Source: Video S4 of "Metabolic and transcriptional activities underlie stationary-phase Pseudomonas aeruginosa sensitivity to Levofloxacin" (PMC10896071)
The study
The authors treat stationary-phase cultures of the bacterium Pseudomonas aeruginosa (strains PAO1 and PA14) with antibiotics, including the fluoroquinolone Levofloxacin (Levo), which inhibits DNA topoisomerases, and examine how single cells respond and how the cells' physiology relates to the response.

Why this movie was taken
It is the second biological replicate for wild-type PA14 under Levo. Cells were grown 16 h to stationary phase with SytoxBlue (marks cells already membrane-compromised before seeding; not among the listed movie channels), diluted in PBS and seeded on a 1.5% agarose pad made from the culture's own cell-free spent medium with 5 µg/mL Levo (about 15× MIC) and 16 µM propidium iodide. Imaging began about 30 min after seeding, at 37°C, 63× objective. Single panel: phase contrast (grey) merged with propidium iodide (red), which enters cells whose membrane is compromised and is used as a sign of non-viability. One frame every 10 min for 24 h; printed clock in hours:minutes, 00:00 to 24:00. Scale bar 10 µm.

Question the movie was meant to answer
What happens to the shape, integrity and propidium iodide staining of individual cells during Levo treatment, and when?

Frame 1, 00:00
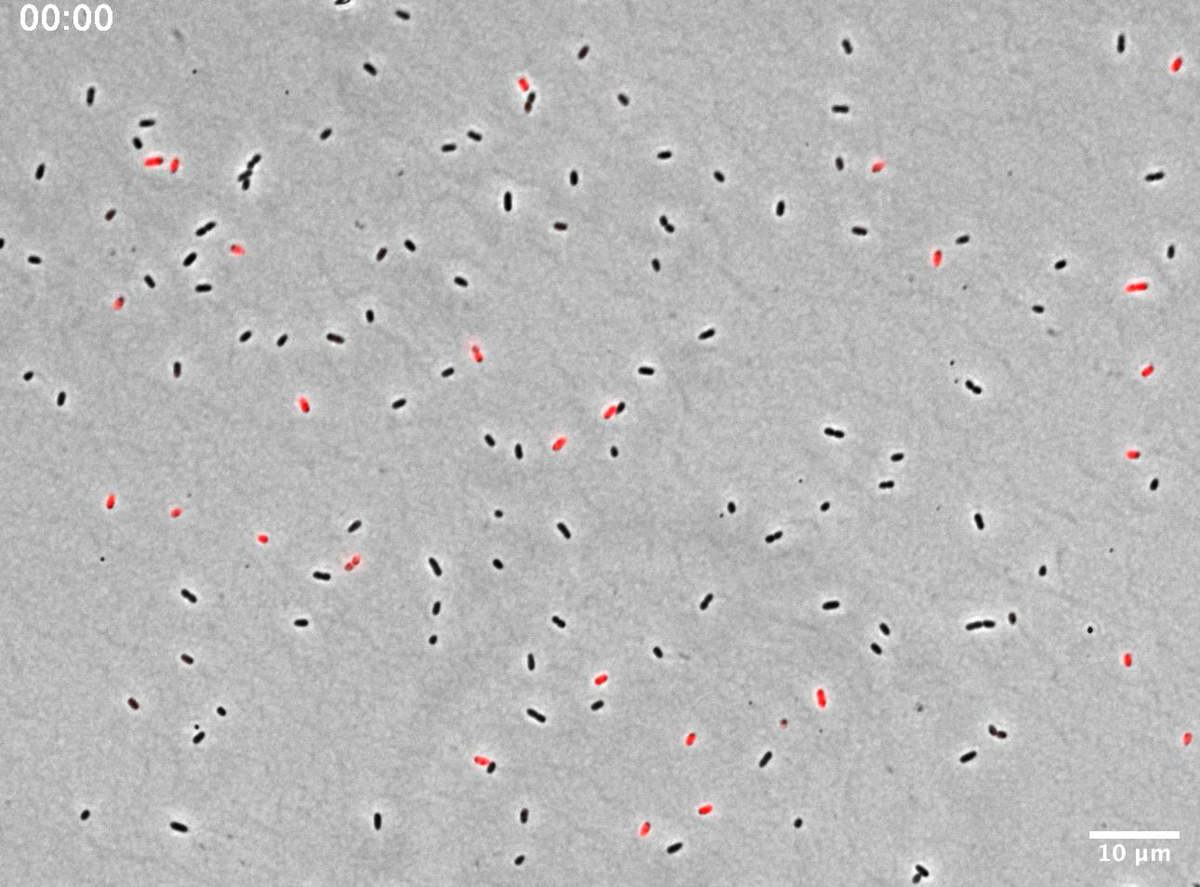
These Pseudomonas aeruginosa cells have left the growth cycle: after 16 h of culture they are short, dense rods, mostly 1–2 µm long, sitting singly or as pairs still joined at a constriction, probably from late divisions. The pad of spent medium offers little to grow on, so it should hold them in stationary phase. A rod keeps its shape because its peptidoglycan wall resists turgor, and its inner membrane keeps propidium iodide away from the nucleic acids. Levofloxacin enters and traps gyrase and topoisomerase IV on cleaved DNA. In other work, these complexes become double-strand breaks when replication or transcription machinery collides with them, inducing the SOS response. The experiment asks what such damage does to cells that are barely growing, and whether and when it breaches the envelope.

After roughly 30 min on drug, most cells remain intact: they are phase-dark, smooth in outline and exclude propidium iodide. Roughly a fifth are already stained, some only faintly, which suggests partial permeability or little accessible nucleic acid. Several stained cells are also less phase-dense, as if they had lost cytoplasm. Many probably died in the ageing culture, but without the SytoxBlue channel early drug killing cannot be excluded. No filaments or rounded cells are evident.

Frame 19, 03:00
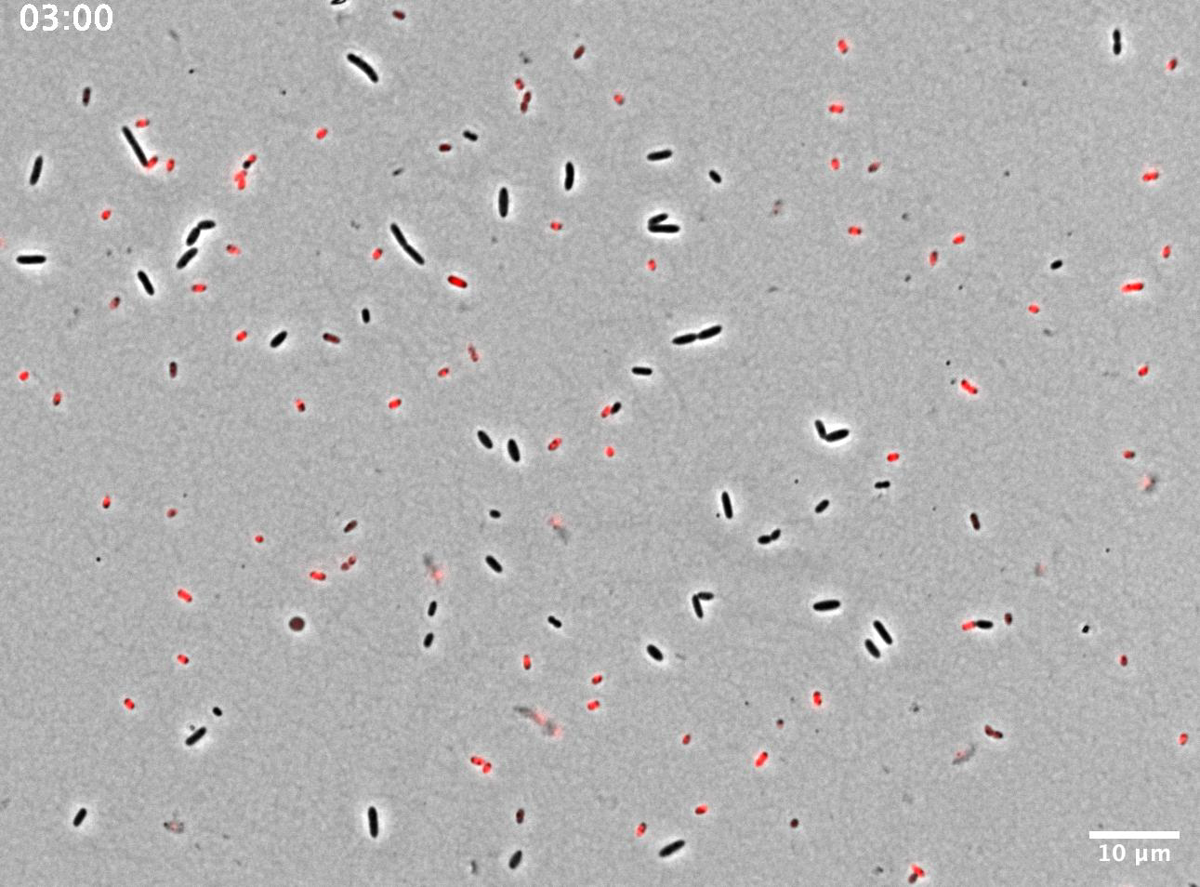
The population is splitting into cells that resume growth and cells that lose their membrane barrier. Many rods have lengthened two- to threefold, visibly from about 01:00, so the spent-medium pad does not hold every cell in stationary phase, as I had expected. Elongation with little division fits SOS-induced division arrest, though some waking pairs hinge at their septum into a V. Lengthening alone does not prove SOS: in this study's movies of PA14 lacking recA, cells also lengthen about twofold within 3 h.

Many other cells take up propidium iodide from 00:30 onward while still short, and stained cells now make up roughly three-fifths of the population. They keep their rod shape, so the inner membrane has failed while the wall largely holds.

A third fate appears by 01:50: about eight cells, some already elongated, collapse into diffuse, weakly stained remnants as the envelope ruptures and spills its contents. One rod has just become a sphere, implying wall failure, and it already holds a little dye. In other P. aeruginosa work, SOS-induced pyocin endolysin causes such rounding and explosive lysis, which is lost without recA (PMC4834629). That is probably the route here, since such collapses are almost absent from this study's recA-null PA14 movies, but this movie does not test it.

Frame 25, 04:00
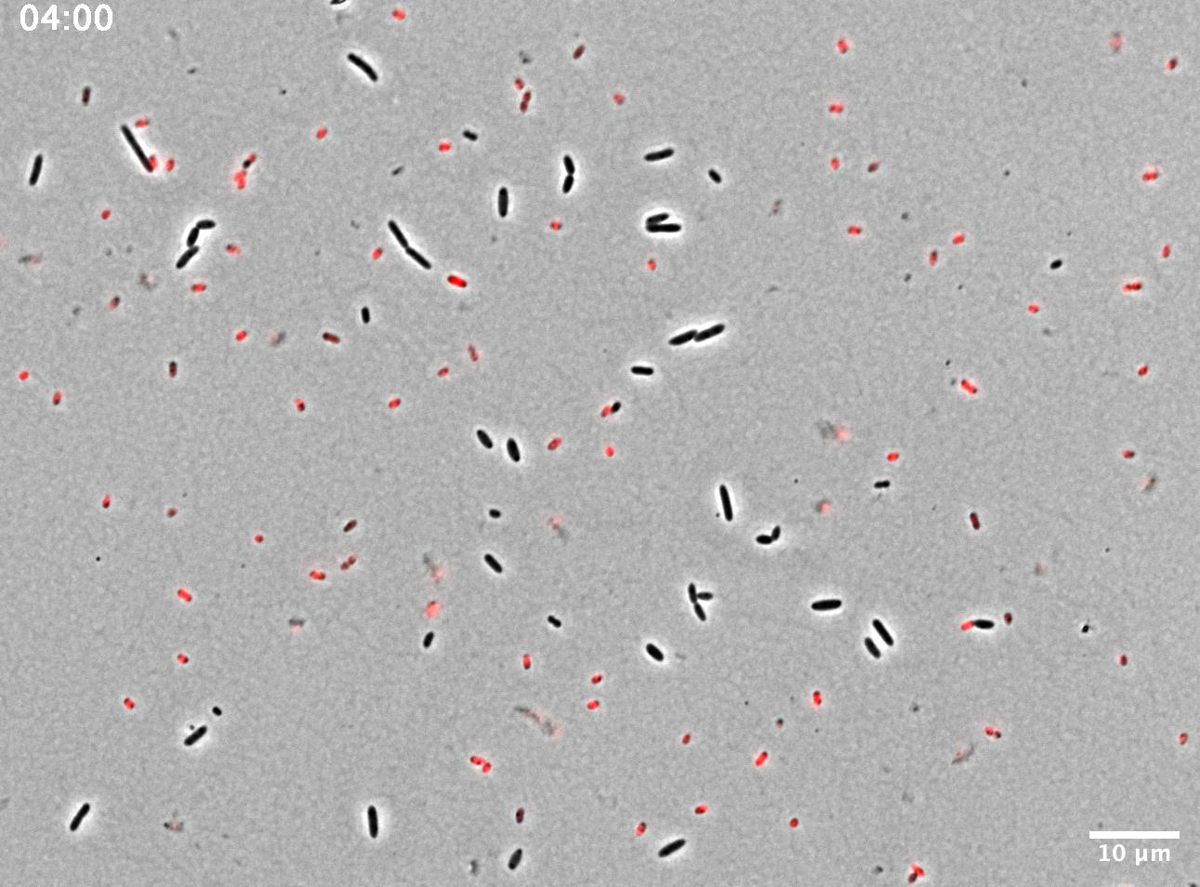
Explosive lysis is now the main way that intact cells are lost: about eight phase-dark cells burst this hour, and the earlier sphere is already a remnant by 03:10. One elongated rod shows the sequence: still an unstained rod at 03:10, a faintly stained sphere by 03:20 and diffuse debris by 03:30. A short rod becomes a brightly stained sphere by 03:30, stays compact at 03:40 and has spread by 03:50. The wall therefore fails before the cell disperses, with turgor rounding the unsupported cell, but the membrane already leaks by the time a sphere is seen. In other work, round P. aeruginosa cells exclude a similar dye until they explode, usually within a minute (PMC4834629), so the ones caught here may be already breached or unusually slow to burst.

Both arms of a V-shaped pair disperse within one 10-min interval, perhaps because sisters share the same damage or lytic programme. Endolysin remains a likely but untested cause. Short cells burst too, so marked elongation is not required.

New staining of cells that keep their rod shape has slowed, and remnants stain weakly, probably because their DNA disperses.

Survivors lengthen only slowly, but a few still divide: one rod pinches into a hinged pair, and a V gains a third cell. Division arrest is thus less general than I suggested; some septa may have been started earlier.

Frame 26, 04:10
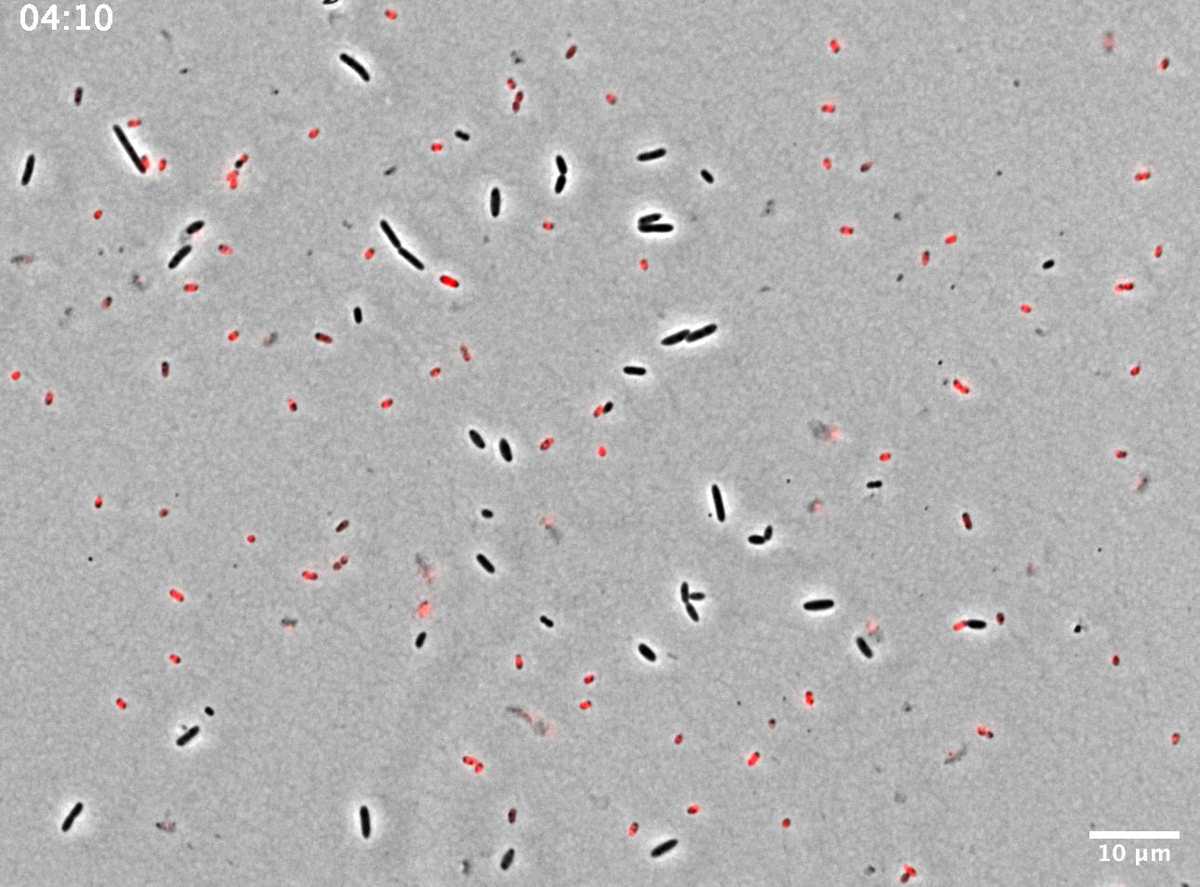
Explosive lysis continues one cell at a time, at roughly the pace of the past hour. In a side-by-side pair, the longer rod was dense and unstained at 04:00 and is now a diffuse, weakly propidium iodide-positive remnant, while its shorter neighbour stays dark and intact. Wall failure, rupture and dispersal of contents therefore fit within 10 min, too fast here to catch a spherical stage.

In the three-cell cluster, one of the two upper hinged cells has burst too, leaving a faint, stained smear against its sister. The sister is still dense but lies at a new angle, as if its connection had been released or the burst had pushed it.

In both places, immediate neighbours survive. Shared damage or a shared lytic programme thus need not make adjacent cells burst together, and lytic enzyme released from one cell, if present, does not promptly kill the next. Each cell probably crosses its own threshold. No other intact rod clearly gains stain, and the survivors barely lengthen.

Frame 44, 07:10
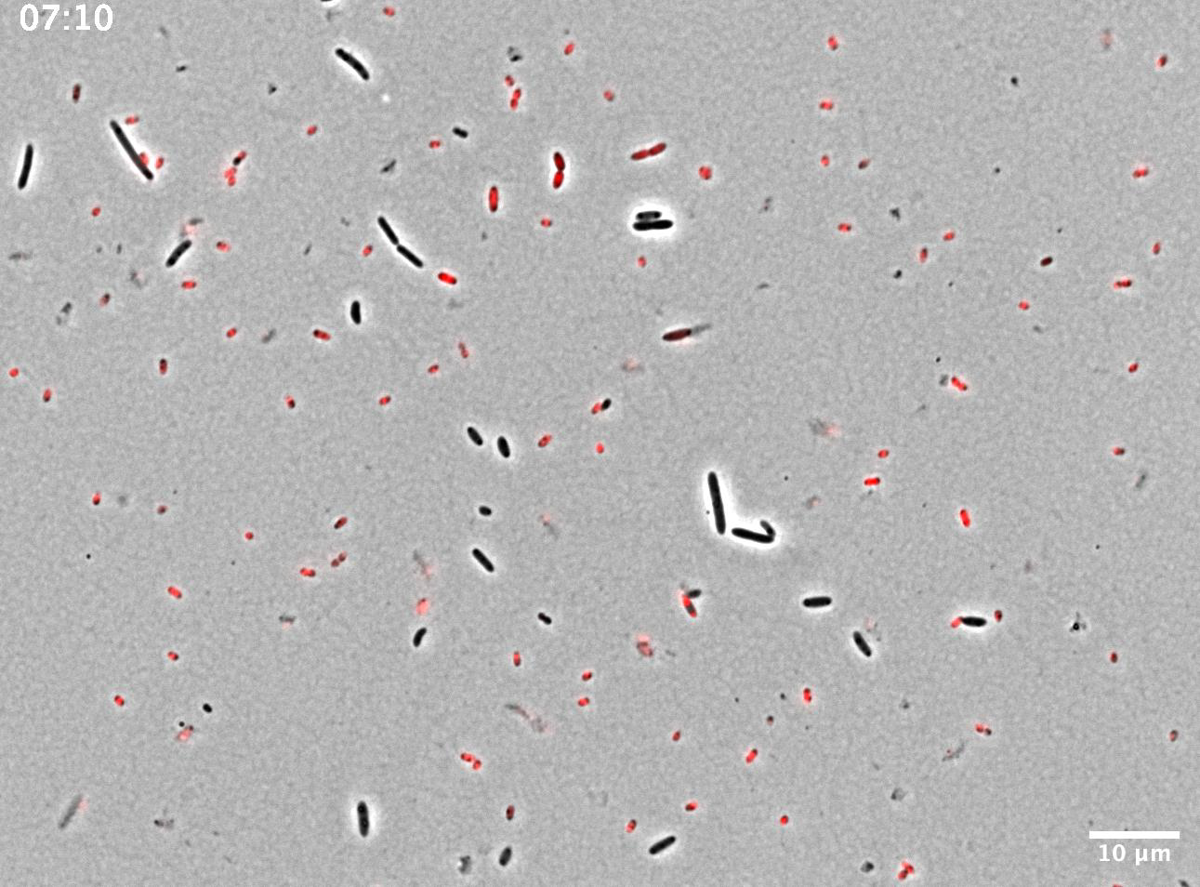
Cell loss is slowing and shifting from explosive lysis toward gradual loss of the membrane barrier. Roughly eight cells collapse or round up in three hours, against about eight in the single hour before 04:00. Meanwhile, several previously intact rods admit propidium iodide while keeping their shape. One is faintly stained by 05:10 and brightens over the next two hours; a hinged pair follows from about 06:00, one cell about 20 min before the other. Their walls hold, so permeability probably rises progressively as repair or energy supply fails.

Three of the collapsing rods are caught as spheres, and all three already stain strongly. An elongated rod rounds by 04:50 and is a remnant by 05:20; a short one rounds by 05:00 and is still a compact sphere at 07:10; a third rounds by 06:10, lasts until 06:50 and is a remnant by 07:10. A leaky sphere can thus persist from minutes to hours, perhaps because leakage relieves the turgor that would otherwise burst it. In an end-to-end pair, one cell becomes a pale ghost while its partner, faintly stained earlier, remains a rod, so even adjoining cells fail differently.

Growth is concentrated in a few survivors. One rod lengthens from about 4 to 7 µm and the neighbouring V-shaped pair also elongates, without a new visible division. Many short intact cells barely change, perhaps still dormant.

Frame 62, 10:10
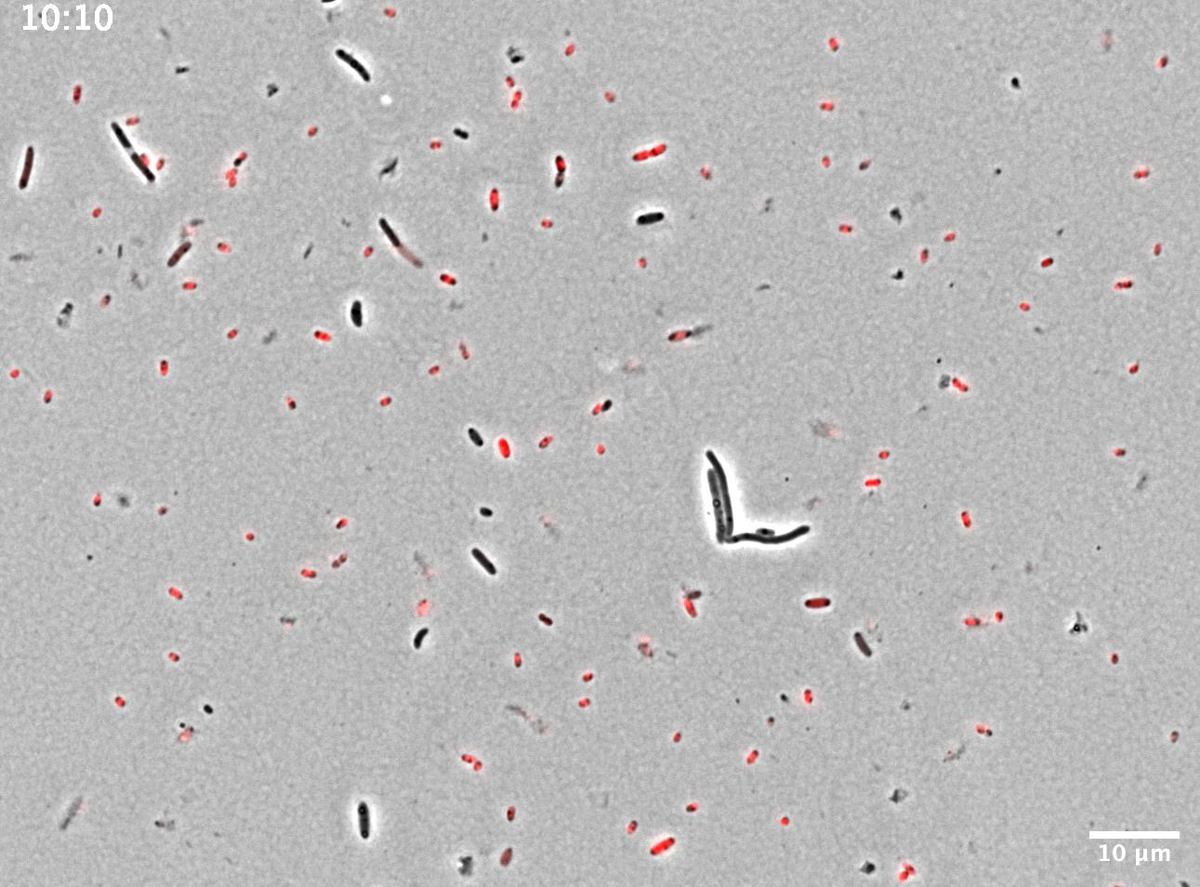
Permeabilisation now clearly outpaces bursting, while one lineage keeps growing strongly despite levofloxacin. About eight intact cells admit propidium iodide and remain rods: two stain brightly by 07:50, and another brightens gradually from 08:10. At least two rods lyse by 07:40, including the longer cell of a side-by-side pair, whose neighbour again survives. At 10:00, one cell of a hinged pair becomes a pale ghost, its partner still dense.

In the growing cluster, the longer cell of the V extends from both ends to two roughly 9 µm arms meeting at a sharp bend, where a septum may have formed; its short sister, folded against it by 08:00, does not grow. Biosynthesis and wall growth therefore continue, probably under incomplete SOS division arrest. The adjacent 7 µm rod nearly stops lengthening, pales and acquires internal spots yet excludes dye. At 08:00 a pale gap opens across it and is gone by 08:10, and by 09:30 a similar gap divides an unstained rod of about 8 µm elsewhere. The ends do not move apart, so this looks like cytoplasm retracting inside a standing wall, perhaps from a septum, and it can reverse. Fluoroquinolone-treated E. coli show comparable phase-light gaps, attributed to small membrane leaks (PMC8055701).

One stained cell loses both dye and density, so propidium iodide fades as dead cells lose nucleic acid and undercounts cumulative death.

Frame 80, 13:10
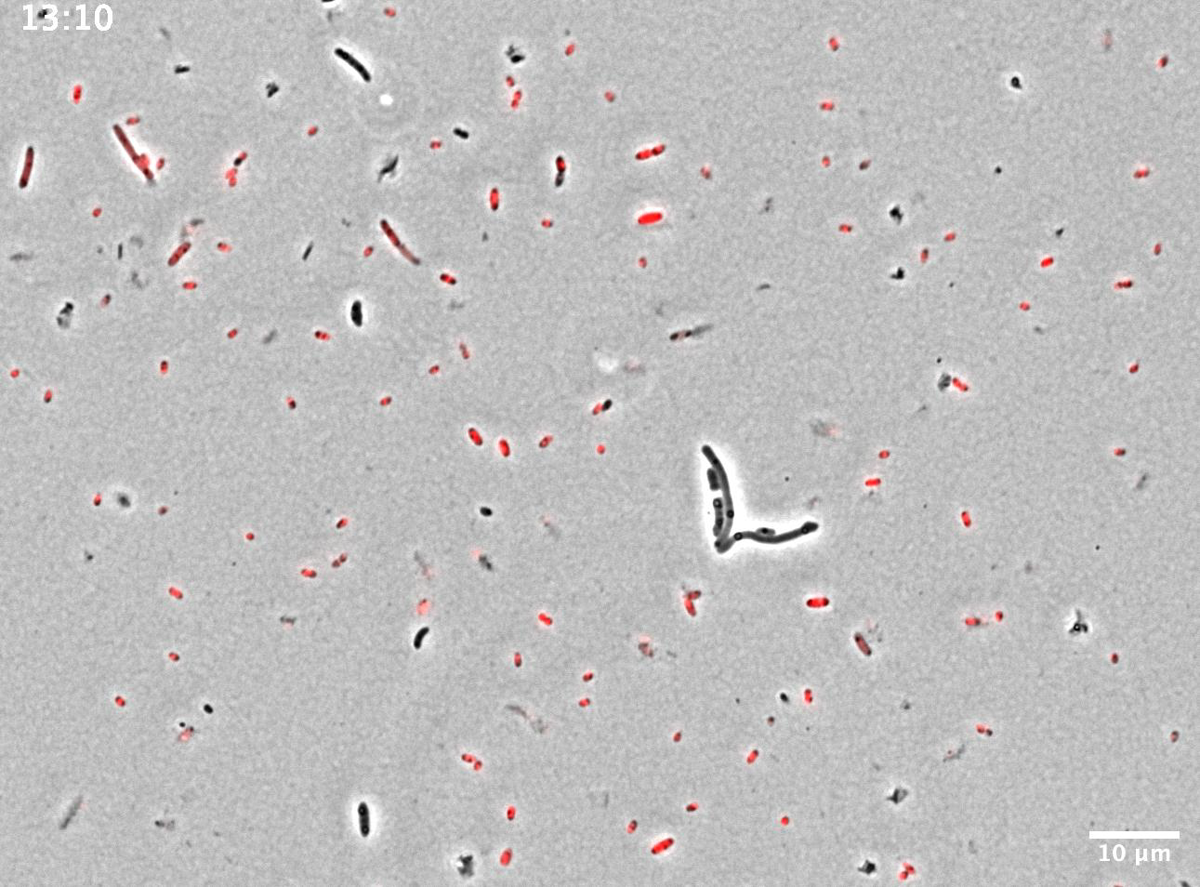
The last lineage growing strongly is now stalling, while intact rods keep failing, mostly by permeabilisation. Each arm of the bent cell gains only about 1–2 µm in three hours, most of it before 11:40, and spots like those in the adjacent straight rod appear inside it. In that rod a pale gap reopens from about 10:30 and now stays, separating dense segments within a standing wall, still without dye.

The other gapped rod shows what can follow. At 11:40 its gap has filled and propidium iodide enters one half; by 12:00 both halves stain. Retracted cytoplasm therefore seems to spread back through the wall when the membrane barrier fails, so this internal collapse precedes dye entry by about two hours and is not a division.

Permeabilisation runs at different speeds: one thick rod stains faintly by 10:40 and brightens until about 12:10, whereas another goes from barely stained to bright within about 10 min, by 11:20. The ghost cell of the hinged pair stains only dimly, probably because it has lost cytoplasm or nucleic acid, and its dense partner now stains too, so that survival was brief. Lysis is rarer: one elongated rod is a stained sphere at 10:30 and debris by 10:40.

A few unstained rods stay dense without growing; the movie cannot say whether they are viable.

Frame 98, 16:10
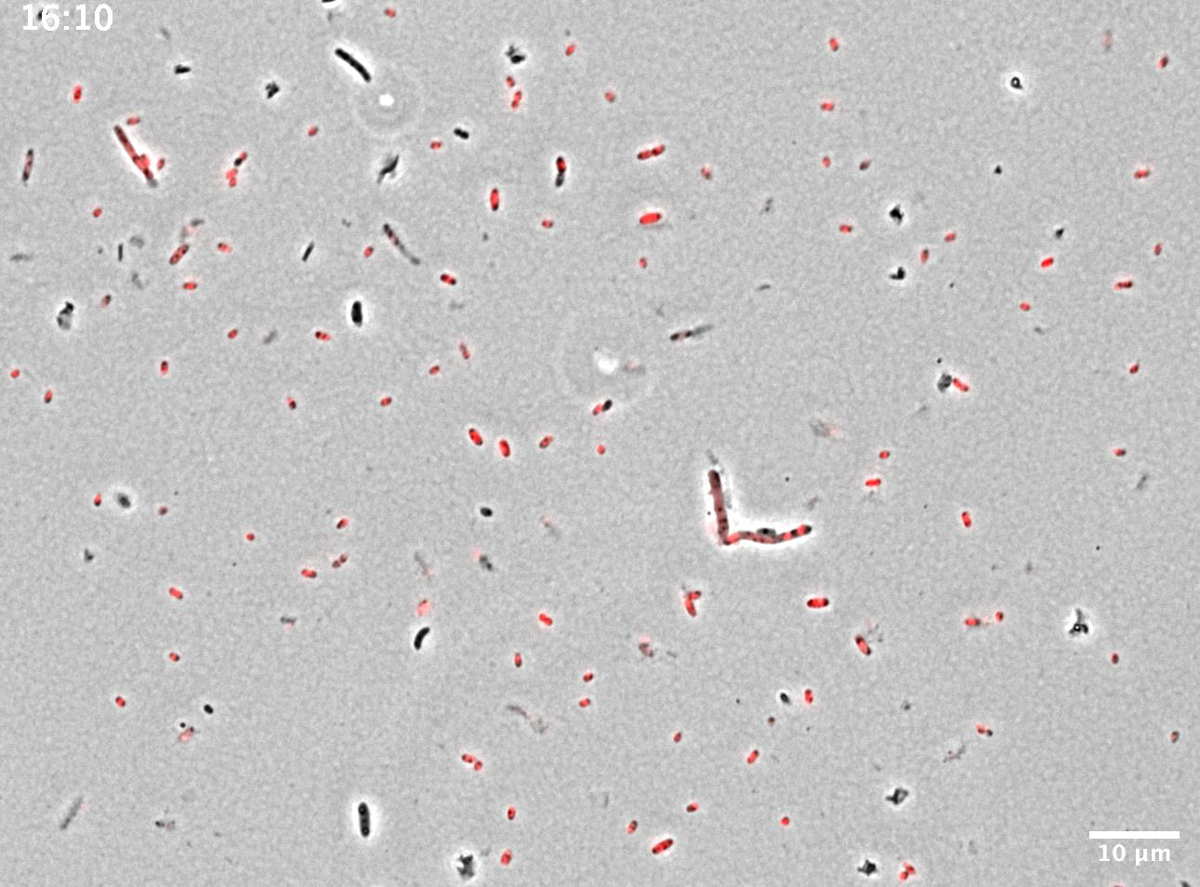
The lineage that grew longest now dies, and its two arms fail differently. Between 13:30 and 13:40 the arm lying against the segmented rod disappears, leaving a faint outline and faint propidium iodide-positive material by the bend, as if it had burst. The other arm is still dense and unstained at 13:40, which supports a septum having already separated the arms into two cells. It then admits dye by 13:50 without losing its shape, and its even stain gathers into patches by 14:40, probably as nucleic acid condenses or is partly degraded.

The neighbouring segmented rod loses its pale gap at 14:10, just as dye enters the half nearer the bend, repeating the refilling seen in the other gapped rod. The stain stops sharply where the gap had been, and the far half stays dense and unstained at 15:20 but is stained by 16:10. A finished septum therefore probably divides this rod into two cells, with the gap opened where cytoplasm pulled back from it.

Elsewhere, the hinged pair that held the ghost cell and another elongated rod pale and lose most of their stain between about 13:40 and 15:00, again hiding earlier deaths. The few dense, unstained rods neither grow nor clearly stain.

